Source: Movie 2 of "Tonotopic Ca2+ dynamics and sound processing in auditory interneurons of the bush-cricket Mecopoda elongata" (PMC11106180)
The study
The authors combine intracellular recording and calcium imaging in two auditory neurons, TN-1 and ON-1, in the prothoracic ganglion of the bush-cricket Mecopoda elongata, to study how sound is processed in their branches.

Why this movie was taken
The text cites Movie 2 for the local neuron ON-1 during playback of a species-specific chirp (280 ms, 70 dB SPL). A single neuron in a live, opened animal was filled through a microelectrode with the calcium indicator Oregon Green BAPTA-1 (brighter when calcium rises). Wide-field camera imaging at 20 or 50 Hz. Three panels, left to right: raw fluorescence (grey), merge, and DF/F (relative fluorescence change, in colour; unnumbered colour bar at upper right). The printed clock runs from -0.80 to 8.68 s; what time zero marks is not stated. The length of the vertical scale bar at lower right is not stated, nor whether the movie averages several presentations. The frames name neither the cell nor its parts.

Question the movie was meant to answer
Does calcium fluorescence in the neuron change around a chirp and, if so, where and with what time course?

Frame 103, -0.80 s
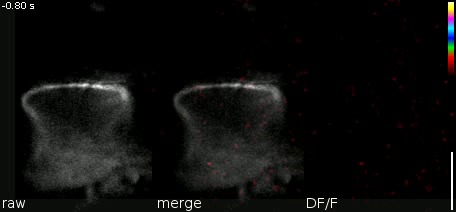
The cell is a single auditory interneuron, named ON-1 on the movie's opening title card, which also names the stimulus, a chirp; ON-1 is a local neuron confined to the prothoracic ganglion. In crickets and bush-crickets, ON-1 is known to carry fine dendritic branches on its soma side, excited by the ear of that side, and beaded, axon-like branches across the midline, from which it inhibits auditory neurons of the opposite side and sharpens left-right contrast (PMC9822282). Spikes and synaptic depolarisation open voltage-gated calcium channels, and pumps and buffers then clear the calcium more slowly. In the cricket omega neuron, accumulated calcium also contributes to an after-hyperpolarisation that reduces later responses. The experiment asks whether a 280 ms chirp raises calcium, and in which branches.

The dye has filled a thick arched process that bends at both ends, probably the neurite linking the two arbors. The hazier fluorescence beneath it is probably finer branches blurred by wide-field imaging; which side is dendritic cannot be read from the frame. Raw brightness here mostly reflects dye amount and cell volume, since Oregon Green BAPTA-1 already fluoresces at resting calcium.

The neuron is at its baseline: DF/F shows only isolated specks, as common outside the cell as within it and not tracing the arch, so they are most likely noise. No calcium response is detectable yet.

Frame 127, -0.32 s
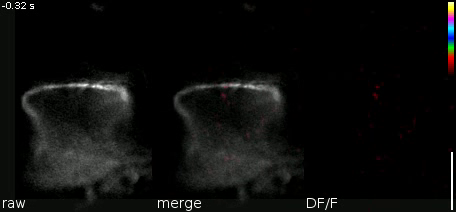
The neuron stays at rest through this half-second, with no calcium rise that can be told from noise. DF/F falls almost silent between the two times, and the arched neurite keeps its shape and raw brightness, so the resting calcium level and the dye signal look steady. This gives a stable baseline for judging a later response.

At -0.32 s a few weak specks return, now mostly within the cell's outline: a small cluster just beneath the middle of the arch, and a sparse scatter toward the arbor below one bend. They could be the first calcium entry into fine branches, but they appear in a single frame, sit at the bottom of the colour scale and leave the arch itself unmarked. Where there is little dye, small fluctuations or slight tissue movement also give large relative changes, so noise remains the safer reading. A true response should persist and grow along connected branches.

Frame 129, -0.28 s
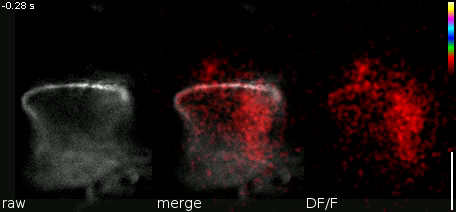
The neuron has begun a calcium response: within about 40 ms its fluorescence rises across much of its branching, weakly at -0.30 s and clearly at -0.28 s. The rise is strongest in the arbor below the more brightly filled bend. It is fainter along the opposite half of the arch and its other side, with a separate patch just outside the arch. Calcium cannot diffuse that far so quickly, so depolarisation or spikes probably spread through the cell and opened calcium channels locally. Fine branches, with much membrane for little volume, would show the largest relative rise, but this does not reveal whether the leading arbor is dendritic or axonal.

The arch has not shifted, which argues against movement. Raw brightness in the leading arbor was still at its resting level at -0.32 s, so the faint specks seen then remain within noise and the onset lies close to -0.30 s. If the chirp caused this rise, clock zero cannot mark its onset.

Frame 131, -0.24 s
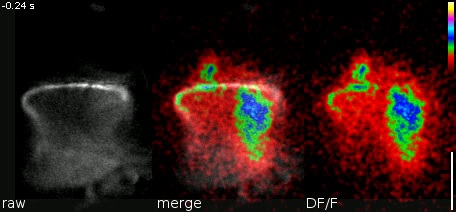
The neuron's calcium is climbing steeply, so entry is now far outpacing clearance. Over 40 ms DF/F rises at each step without levelling off, most strongly in the same arbor below the brightly filled bend. The rise grows in place: the sites that were strongest at -0.28 s lead again, which fits local channel opening better than calcium spreading from one source. Repeated spikes and synaptic depolarisation probably add calcium faster than pumps remove it, though single spikes cannot be resolved here.

The patch outside the arch now joins it at a strongly responding segment, so it is probably a side branch rather than a separate site. From there the rise follows the arch around the opposite bend, while the stretch toward the leading arbor responds less. Thickness alone does not explain this, since both stretches are thick; channel density or overlapping fine branches may differ. The faint surrounding rise is at least partly out-of-focus light, so it need not mark active branches.

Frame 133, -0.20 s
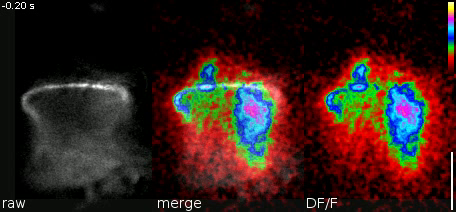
The neuron is still gaining calcium about 100 ms after the rise began, but already more slowly than at the onset. DF/F climbs at both steps and the core of the leading arbor moves into the upper part of the scale, yet that arbor's raw brightness now gains per frame less than half of what it did in the first 60 ms. Firing that adapts after a strong start would do this; so would faster clearance, or a dye that approaches saturation. Dye binding and slow clearance would also blur separate spikes or sound pulses, so a smooth rise need not mean steady firing.

The arch segment where the side branch joins now approaches the arbor's level, and the opposite bend strengthens along its downward limb, slowing less than the arbor. The brightly filled bend stays low, and its raw gain is only about half that of the opposite bend, so its bright resting dye alone does not explain the difference; channel density or overlapping fine branches may. Much of the hazy dye far below the arch also responds weakly, showing that dye amount does not set the response.

Moderate signal now fills the hollow under the arch in patches. Fine branches may contribute, but scattered light from the strong sites could do the same.

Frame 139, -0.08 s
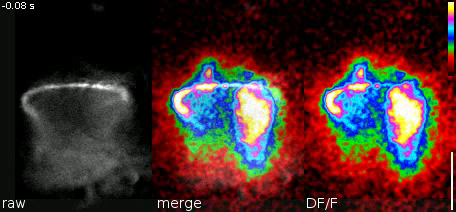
The neuron is still accumulating calcium more than 200 ms after the rise began, so entry continues to outpace clearance, at a slower but steady pace. DF/F climbs at every step. The leading arbor's core reaches the top of the scale first, then the opposite bend and the arch segment at the side branch follow. The scale hides further growth at these sites, but the raw image does not, and there the leading arbor and the bend are both still brightening. If the 280 ms chirp started this rise, it is probably still playing. The pulses of this species' chirp grow louder towards its end (PMC3357476), so sustained or increasing excitation would explain the continued climb.

The arch between the side branch and the leading arbor now shows a thin, weaker line of response, linking the two regions. Its raw gain is about three-quarters of that in the neighbouring segment, so calcium clearly enters there too; brighter resting dye makes the relative change look smaller still.

Signal under the arch strengthens mainly beside the opposite bend, leaving a weaker strip next to the leading arbor. Scatter from that arbor alone therefore cannot explain it; fine branches near the bend, or blur from the bend itself, are likelier.

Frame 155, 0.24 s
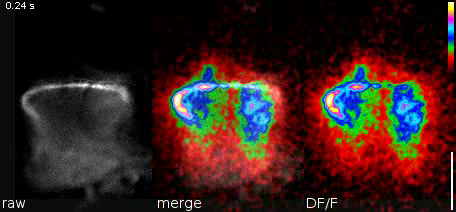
The neuron passes its calcium peak and begins to recover, so clearance now exceeds entry. DF/F grows until about -0.02 s, is already shrinking at 0.02 s, then falls everywhere, quickly at first and more slowly after about 0.14 s. The rise lasted roughly 280 ms, matching the chirp, so excitation probably ended with the sound near clock zero; the TN-1 neuron in the paper's other chirp movie also peaks at -0.02 s. Binding to buffers and pumping then take over.

Recovery differs between branches. The leading arbor drops from the top of the scale to its middle or below, while the opposite bend keeps a core near the top and is now the strongest site. The raw image, which is not clipped, confirms this: by 0.24 s the arbor has lost nearly half of its gain and the bend only about a quarter. Fine branches have much membrane per volume, so they probably clear calcium faster than the thick neurite; lingering entry at the bend is possible.

Signal in the hollow beside that bend seems to fall well before the bend's core, but clipping delays the core's visible fall. In raw brightness the hollow loses only slightly more than the bend (about a third against a quarter), so fine branches there and blur from the bend both remain possible.

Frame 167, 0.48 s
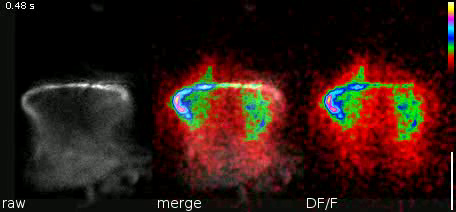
The neuron keeps clearing calcium, with no sign of renewed excitation: DF/F falls in every strongly responding region, fastest before about 0.36 s and more gently afterwards. Buffering and pumping by the cell probably set this pace, although slow calcium release from the dye would prolong it.

The branches now separate more clearly by recovery rate. The leading arbor breaks up into weak patches, and the side branch and the hollow beside the opposite bend fade too, while that bend's core only slips below the top of the scale. By 0.48 s the bend keeps about 60% of its peak gain in raw brightness, the arbor less than 40%. This supports the idea that the thick neurite has less pumping membrane per volume, though weak continued entry at the bend remains possible.

The middle stretch of the arch now stands out as a continuous thin line because its surroundings fade faster. It is itself declining, by about a fifth over this interval, and still holds about half of its peak gain, between the bend and the arbor. The brightly filled bend stays low, so thickness alone does not decide how much signal persists.

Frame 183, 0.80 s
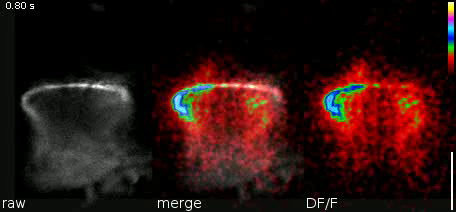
The neuron is still clearing calcium about 0.8 s after the likely end of the chirp, and no branch shows a renewed rise. The decline is gradual, and residual calcium is now strongest in one part of the cell. The leading arbor shrinks to a few stronger specks in a weak, diffuse signal, about a quarter of its peak gain, and the side branch falls to the level of the surrounding faint signal. The opposite bend and the adjoining arch segment keep a compact response that follows the thick neurite, though the bend's core has dropped to mid-scale, about half of its peak gain.

The thin line along the middle of the arch breaks up on the colour scale after about 0.58 s. In raw brightness this stretch falls only gradually and still holds about 40% of its gain, much as the adjoining segment does, so the main neurite as a whole is recovering more slowly than the leading arbor. The strong DF/F signal still stops near the side-branch junction, so calcium diffusing along the neurite probably contributes little there.

In the cricket omega neuron, such lingering calcium supports after-hyperpolarisation. Here it could similarly dampen a following response, but membrane potential is not shown.

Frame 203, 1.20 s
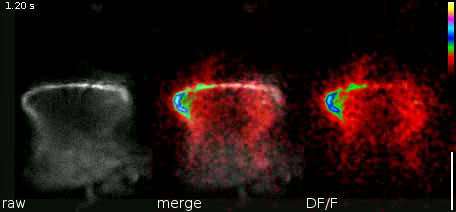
The neuron is still clearing calcium, now slowly, and its strongest excess is at the opposite bend and the limb just below it. No branch shows a renewed rise, so there is no sign of further excitation strong enough to reload the cell. The leading arbor loses its last stronger specks after about 1.1 s, leaving a weak, diffuse signal that still stands above the fading centre and lower dye. Its calcium, or blurred signal from it, has therefore not quite returned to rest: about a fifth of its peak gain remains, against nearly half at the bend.

The bend's core narrows but holds near mid-scale, while the adjoining arch segment drops to the lower part of the scale by about 0.94 s and is now linked to the bend by only a thin, weak bridge. These stretches look similarly thick, and their raw brightness rose by similar amounts at the peak, which weakens my explanation that volume alone slows clearance. The bend may have fewer pumps or more buffer, or admit a little calcium still; a larger calcium load there could also have been hidden if the dye saturated. The movie cannot separate these.

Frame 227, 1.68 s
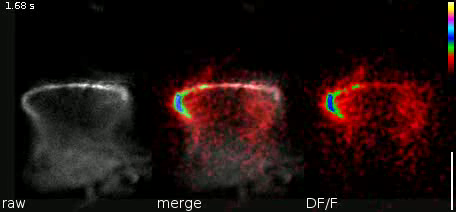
The neuron is in the slow tail of its recovery: calcium still falls, but only slightly over this half-second, and no branch shows a renewed rise. The bend's core slips a little below mid-scale and the response narrows to a thin crescent along the neurite. The moderate signal on its inner side drops out by about 1.36 s, so it was probably blur from the core or nearby fine branches that cleared sooner. The adjoining arch segment shrinks to a few weak spots, while the diffuse signal in the leading arbor thins only slowly.

A fast fall followed by a long tail would fit rapid binding to buffers, then slower pumping as calcium unbinds from buffers and dye; weak continued entry at the bend is not excluded. A faint line persists along the middle of the arch, so that stretch has not fully recovered either. Residual calcium therefore outlasts the roughly 0.3 s rise by well over a second, with nearly 40% of the peak gain still present at the bend.

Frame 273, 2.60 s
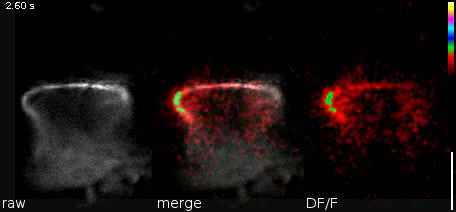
The neuron is still slowly clearing calcium, and the bend continues to lag behind the rest of the cell. Its core falls from just below mid-scale to the lower part of the scale, then shrinks to a short, broken crescent, but it still holds nearly 30% of its peak gain, while the leading arbor is down to about a tenth. The continued fall argues against a steady calcium leak at the bend, though a waning inflow remains possible. Slow pumping, as calcium unbinds from buffers and dye, is likelier.

The adjoining arch segment loses its last stronger spots by about 2.14 s. It now joins the middle of the arch in one thin, weak line, while the side branch, leading arbor and lower dye thin to scattered specks. The thick neurite thus outlasts the finer branches, partly restoring the volume explanation, although its greater dye content also makes weak signal easier to detect.

Chirping males of this species call about every 2 s (PMC3357476), so a following chirp could meet residual calcium; no renewed rise is visible here.

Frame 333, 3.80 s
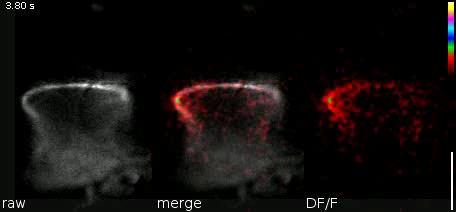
The neuron is close to rest, and clearance has slowed to a crawl: nearly 4 s after the likely end of the chirp, the calcium excess that stands out most clearly is at the opposite bend and along the limb below it, about a fifth of the peak gain. The bend's core stays a short crescent until about 3.0 s, then shrinks to a flickering speck, while a weaker response still follows the neurite into the adjoining arch and down the limb. As calcium falls toward rest, pumps probably work more slowly and calcium leaves buffers and dye only gradually.

The middle of the arch loses its continuous line after 2.6 s and breaks into specks on the colour scale. In raw brightness the arch still keeps about 15% of its peak gain, roughly twice the fraction left in the leading arbor, so the thick neurite does outlast the finer branches. Volume may therefore slow clearance along the whole neurite, with locally weaker clearance at the bend on top of it. No renewed rise appears, so the neuron shows no sign of a second strong excitation.

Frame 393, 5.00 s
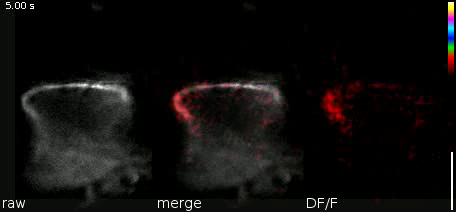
The neuron is almost back at rest: over this 1.2 s its remaining calcium excess falls slightly further and stays centred on the opposite bend. The bend's peak flickers around the low part of the scale, and a single stronger speck returns at 4.60 s but is gone by 4.80 s. It does not spread along the neurite, so it is more likely noise than fresh calcium entry.

The adjoining arch segment weakens to near the display threshold after about 4.8 s, leaving a short crescent around the bend and down its limb as the clearest signal; in raw brightness the segment still keeps about a tenth of its gain. The leading arbor thins to sparse, faint specks, close to its state before the response.

Bleaching should lower fluorescence, so it cannot produce this local excess. Slow release of calcium from buffers and dye, with weak pumping near rest, remains the likeliest cause. A tissue shift at this bright edge is unlikely to mimic it, since the arch shows no measurable displacement.

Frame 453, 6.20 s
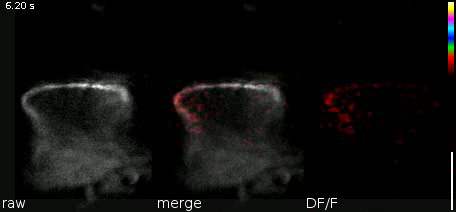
The neuron continues its last slow return toward rest, and the calcium excess at the opposite bend is now close to the detection limit of DF/F. The bend holds a compact, weak response until about 5.6 s, then shrinks. By 6.20 s it has broken into specks around the bend and along the upper part of its downward limb. The specks lower on the limb are no brighter than the flicker between neighbouring frames, so they do not show calcium moving down the neurite.

The leading arbor has lost nearly all its scattered signal, which makes its recovery look complete within the noise. A faint, broken line still traces the arch at 6.20 s, where the adjoining segment hovers near the display threshold.

The bend's continued decline again fits slow unloading of buffers and dye better than a steady leak or a fixed tissue shift. No branch shows renewed calcium entry.

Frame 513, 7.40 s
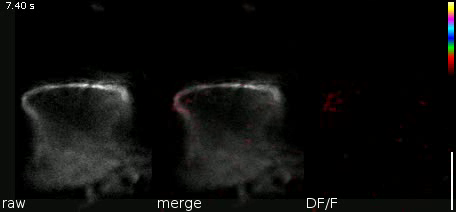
The neuron is at rest within the noise almost everywhere except at the opposite bend and the top of the limb below it, where the last calcium excess, just under a tenth of the peak gain, fades slightly over this 1.2 s. In DF/F a weak patch stays at the bend at every step, while specks elsewhere, including the leading arbor, come and go. This persistence makes chance noise unlikely at the bend, and the patch was absent before the response, so a small residue of the original calcium load is the likeliest source.

The faint line along the arch is lost by about 6.6 s, and the stronger specks lower on the limb do not persist, supporting the view that calcium was not moving down the neurite.

The decline is now so slow that weak pumping against calcium still leaving buffers and dye cannot be told from a slight baseline drift at this site. No branch reloads, so the movie still shows only one calcium response strong enough to detect.

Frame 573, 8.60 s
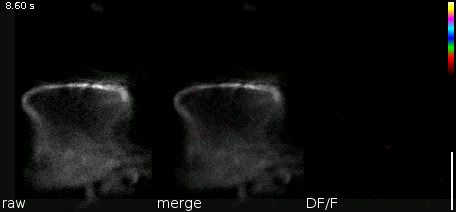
The neuron has returned to rest within the limits of detection, and the last DF/F signal at the opposite bend is now lost. The bend's patch breaks up by 7.60 s, leaves a few specks along the bend and upper limb until about 8.20 s, and is absent at 8.40 and 8.60 s; in raw brightness the bend is within a few per cent of its peak gain from its resting level. This fits the end of slow unloading from buffers and dye, although a very small lasting offset cannot be excluded.

The final step may look sharper than the biology. Specks vanish across the whole field at once after 8.20 s, so a small common drop in fluorescence or noise probably pushed a weak residue below threshold. Lasting bleaching is not apparent, because the leading arbor, the arch and the lower dye are back at the brightness they had before the response.

The arch keeps its shape and dye, so the cell appears intact. The movie thus shows one detectable response, rising over roughly 0.3 s and recovering over seconds, slowest at the opposite bend. Without a sound or voltage trace, its link to the chirp remains inferred.

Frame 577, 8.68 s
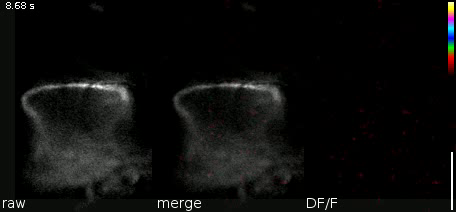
The neuron stays at rest to the end of the movie, with no second calcium response. DF/F is almost empty through 8.66 s, then weak specks appear at 8.68 s, scattered through the hollow under the arch and the lower dye, with a few outside the cell. They arrive in a single frame, sit at the bottom of the scale and follow neither the neurite nor the leading arbor as the real response did. The raw image also turns grainier in that frame, so they are most likely noise, probably from image processing or video compression.

This also qualifies my reading of the quiet at 8.40 to 8.60 s, which may have been partly smoothing. Yet the opposite bend stays unmarked even when noise returns, so its calcium is probably back to baseline within detection.

The arch keeps its shape and brightness, so resting dye signal looks stable. Whether the neuron's membrane potential and responsiveness have also recovered cannot be seen here.

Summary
A single auditory interneuron, named ON-1 on the movie's title card, turns synaptic drive and spikes into calcium entry through voltage-gated channels, then clears the calcium by buffering and pumping. Oregon Green BAPTA-1 reports the balance of the two. The neuron rested from -0.80 s to about -0.32 s. By -0.28 s calcium was rising across much of its branching, too fast for diffusion from one source, so electrical excitation probably opened channels locally. The arbor below the brightly filled bend led, followed by the opposite bend and the arch segment at a side branch. The rise was steepest in the first 60 ms, continued more slowly, lasted about 0.3 s in all and ended near clock zero. Clearance then dominated, fast at first and slower later. In raw brightness the leading arbor lost half of its gain about 0.3 s after the peak, the arch after 0.5-0.6 s and the opposite bend only after about 1 s. The bend still held nearly half at 1.20 s and almost a fifth at 5.00 s; its DF/F signal was lost by about 8.4 s. In crickets, lingering calcium in omega neurons dampens later responses; whether it does here is untested.

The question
The movie answers partly. Fluorescence clearly changes, and the place and time course are clear: near-empty DF/F at -0.80 s, a strong response in the leading arbor, side branch and opposite bend at -0.20 s, a residue strongest at that bend at 1.20 s and 5.00 s, and only noise at 8.68 s. The raw image shows no measurable shift and most of the cell ends at its starting brightness, which argues against movement and lasting bleaching. DF/F is clipped at the peak and its scale is unnumbered, but the raw image is not clipped: the leading arbor, opposite bend and adjoining arch brighten by similar amounts, the brightly filled bend by about half as much. The link to the chirp is inferred. The title card names a chirp, the rise lasts about as long as the 280 ms chirp, the TN-1 chirp movie also peaks at -0.02 s, and in the paper's ON-1 tone movie calcium rises within about 40 ms of the sound marker. Yet this movie has no sound trace or silent control, and its time zero is undefined; in the ON-1 tone movie zero is tone onset, which cannot hold here for a chirp-driven rise. Dendritic and axonal sides cannot be assigned.

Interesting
First, the opposite bend stays loaded for seconds after the leading arbor has largely recovered. It could be a local calcium store of recent activity, through weak pumping or strong buffering; a larger initial load is less likely, since the peak gains are similar, unless the dye saturated. I am confident of the difference, not its cause. A low-affinity dye and pump blockers would help.

Second, the two bends differ sharply although both are thick: the brightly filled one responds less, in raw gain as well as in DF/F, so its bright resting dye alone does not explain it. Channels may be unevenly distributed, or overlapping branches may add to the other bend. I am fairly sure of the difference; two-photon imaging during injected-current spikes, with and without calcium-channel block, would test it.

Third, residual calcium outlasts the roughly 2 s chirp interval known for this species (PMC3357476): about a third of the peak gain remains at the bend by then. It could therefore build up during song and reduce later responses. This is a guess, and dye buffering may prolong the tail. Imaging chirp trains while recording membrane potential, with varied dye load and a calcium chelator, would test it.

